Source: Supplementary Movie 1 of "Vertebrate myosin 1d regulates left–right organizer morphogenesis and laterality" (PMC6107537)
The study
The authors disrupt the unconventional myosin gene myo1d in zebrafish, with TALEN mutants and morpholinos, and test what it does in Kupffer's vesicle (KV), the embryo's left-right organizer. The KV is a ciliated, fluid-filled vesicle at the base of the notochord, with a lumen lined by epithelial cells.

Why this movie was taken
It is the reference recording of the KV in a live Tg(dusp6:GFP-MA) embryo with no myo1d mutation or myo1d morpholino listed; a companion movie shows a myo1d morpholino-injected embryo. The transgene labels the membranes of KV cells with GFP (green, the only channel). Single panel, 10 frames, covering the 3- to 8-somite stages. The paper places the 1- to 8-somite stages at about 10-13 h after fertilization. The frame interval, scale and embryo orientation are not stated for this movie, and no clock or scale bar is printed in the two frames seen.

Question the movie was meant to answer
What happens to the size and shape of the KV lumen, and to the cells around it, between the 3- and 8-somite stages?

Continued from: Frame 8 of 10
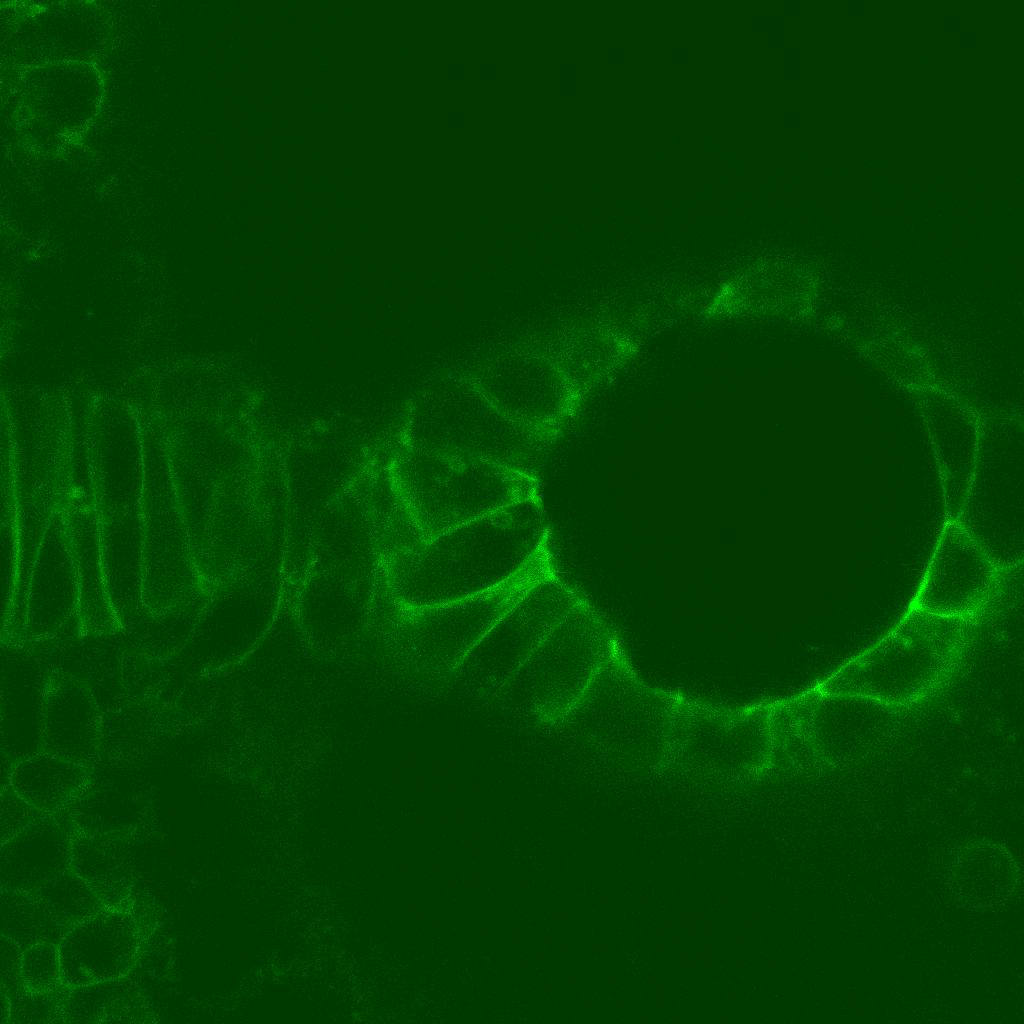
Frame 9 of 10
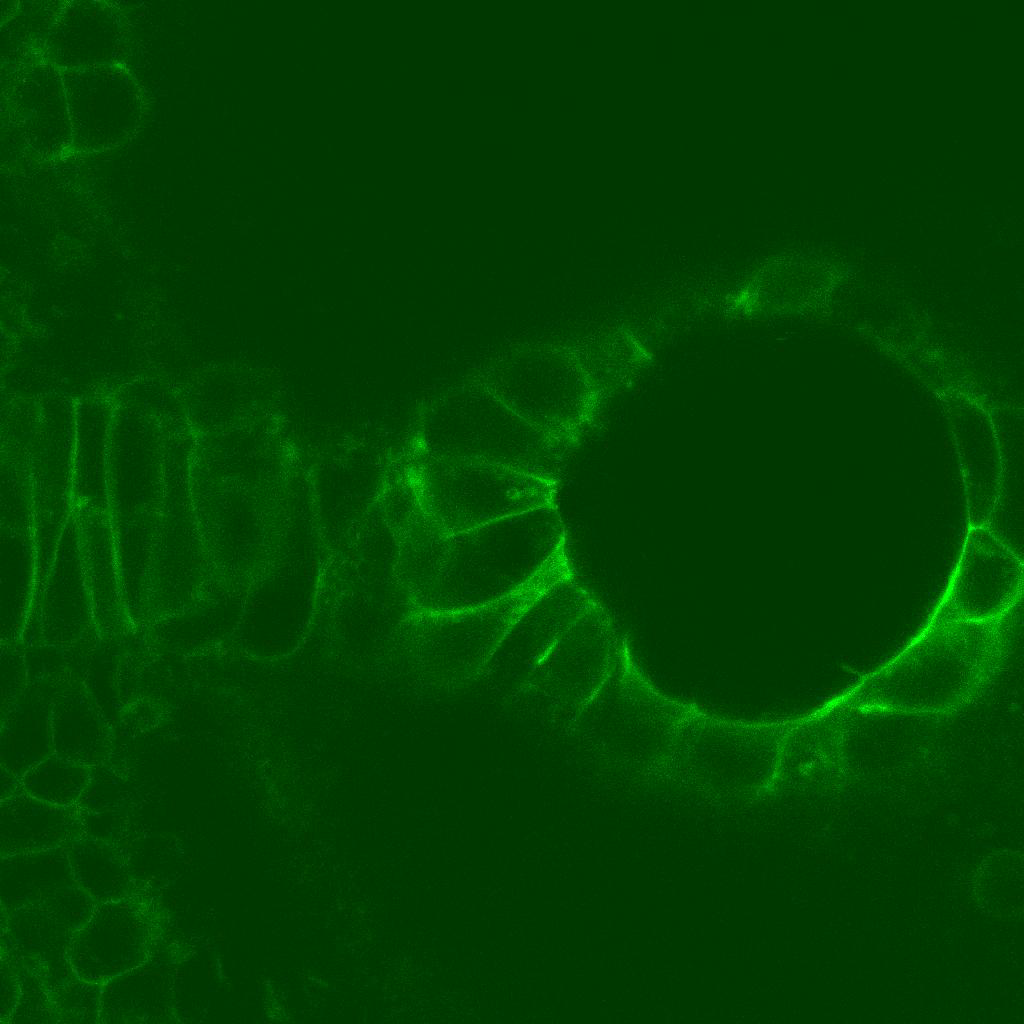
Kupffer's vesicle remains near its plateau: the lumen's cross-section again gains only about 5%, close to the measurement limit, and stays nearly circular. The corner and far wall move mostly together, so much of the displacement is tissue movement or drift. Fluid entry probably still slightly exceeds leakage and wall resistance.

A far-side lining cell now shows a short, thin membrane projection rooted on its apical face and reaching into the lumen. It appears where a detached streak had hung in the lumen and travelled with the far wall over the previous three frames, so it probably existed already and has now come into the plane along its length. A cilium fits best; its full length and beat are not resolved. It is not the striped patch, which lay on the neighbouring cell and is no longer seen, so these are probably two separate structures.

The far-side apical outline looks thicker and brighter, but lateral membranes no longer meet it as crisply, so a focal shift is likelier than added membrane. At the corner, narrow apices remain packed. The spindle cell's upper neighbour holds several small labelled rings near its apex, probably vesicles lingering or turning over there, without visible fusion.

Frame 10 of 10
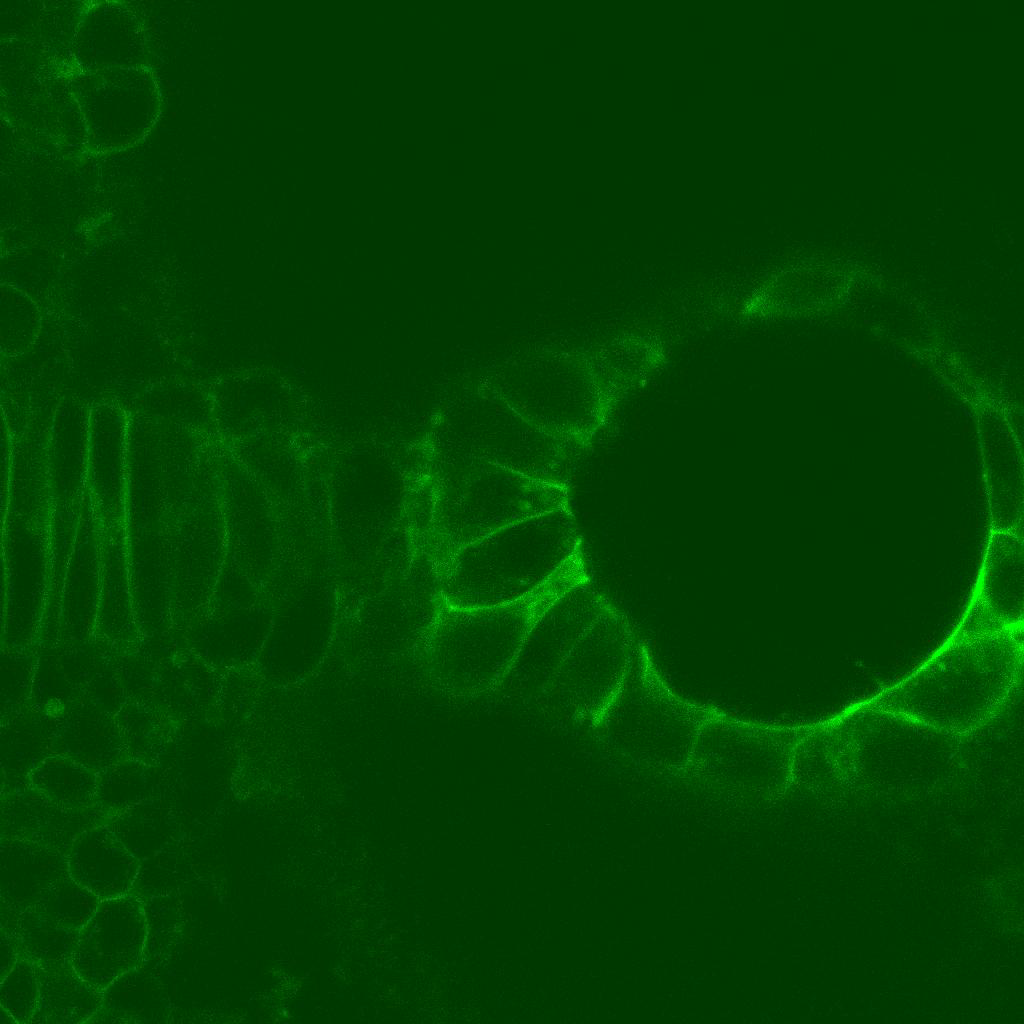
Kupffer's vesicle ends the recording near its plateau: the lumen's cross-section gains only a few percent, within measurement error, and stays nearly circular. The notochord-like stack and corner shift together, with the far wall only slightly ahead, so there is still no sign of axial compression. Fluid entry is probably almost balanced by leakage and wall resistance.

The far-side cell keeps its membrane projection, which moves with the apical face but now stands at a steeper angle and looks slightly longer, with a bright tip. A persistent base and changing angle fit a beating cilium, although the stroke is not resolved.

Corner cells remain tall with tightly packed apices, while far-side cells remain broad along the lumen. Labelled vesicles still sit near the spindle cell neighbour's apex, without visible fusion. Overall, this vesicle's section enlarged roughly sixfold, fast at first and then slowing, while its lining became smooth and regionally different in shape.

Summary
Kupffer's vesicle swells as a closed epithelial sac whose lining cells remodel as the lumen grows. In other embryos, CFTR-driven chloride secretion draws in the water, and cilia then drive the left-right flow; neither secretion nor flow is measured here. The movie spans the 3- to 8-somite stages, ending near 13 h after fertilization; without a frame interval, finer timing rests on frame number. The lumen's cross-section grew about threefold by frame 3, then nearly twofold more by frame 10, roughly sixfold overall. Growth paused in this section at frame 5, resumed by about a fifth at frame 6, and slowed to about 5% per frame by frames 8-10, probably as fluid entry approached leakage and wall resistance. An angular, then scalloped lumen became almost circular. Cells beside the notochord-like stack stayed tall with narrow, packed apices, while many opposite cells presented broad, taut faces. Labelled rings and puncta came and went near apices without visible fusion. Focal shifts limit comparison of individual cells.

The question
The movie partly answers it. For lumen size and shape the answer is fairly clear: the section enlarges roughly sixfold (five to eight, because frame 1's blurred edge is hard to place), quickly in frames 1-3 and slowly in frames 8-10, and rounds from angular (frame 1) to nearly circular (frames 8 and 10). Growth slows strongly, but a true stop is not shown. For the cells, frames 3, 6, 8 and 10 show elongated, tightly packed cells at the probable anterior corner and broader cells elsewhere, the pattern known from other embryos. Stretch by the lumen need not be its cause: there it can arise without lumen growth (PMC5800858). Because the plane shifts, frame 1 cannot show when this difference began. One section of one embryo gives neither volume nor normal variation, and cannot itself show what myo1d does.

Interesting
1. Two dim compartments beside the lumen in frame 1 lie within open lumen in frame 2, and corner cells later hold labelled rings near their apices (frames 5, 7, 9). Large vacuoles may merge with the lumen, as a walled compartment does in the study's other wild-type recording; displaced cells or a new plane could also explain frame 2, and the rings may be endosomes retrieving membrane. The rings are fairly certain, merging speculative. Fast volumetric imaging with Rab5 and Rab11 markers and a lumen-injected dye would separate these routes, and myo1d mutants would test its involvement.

2. A far-side cell bears a thin lumenal projection in frames 9 and 10, foreshadowed by a streak that moves with the wall in frames 6-8. Striped patches lie at other cells (frames 3-5 and 6-8). These are probably cilia; I am moderately confident. Arl13b labelling and high-speed imaging would test identity and beating. If confirmed, this membrane marker could report cilia and cell shape together.

3. The lumen expands mainly away from the corner: from frame 1 to 6 the corner barely moves overall while the far wall travels far. Axial tissue or the matrix described on the anterior side in other embryos (PMC5800858) may anchor or stiffen it. The asymmetry is fairly certain within this view, its cause speculative, and drift contributes. Laser cuts between the stack and corner, with volumetric tracking, would test anchoring.

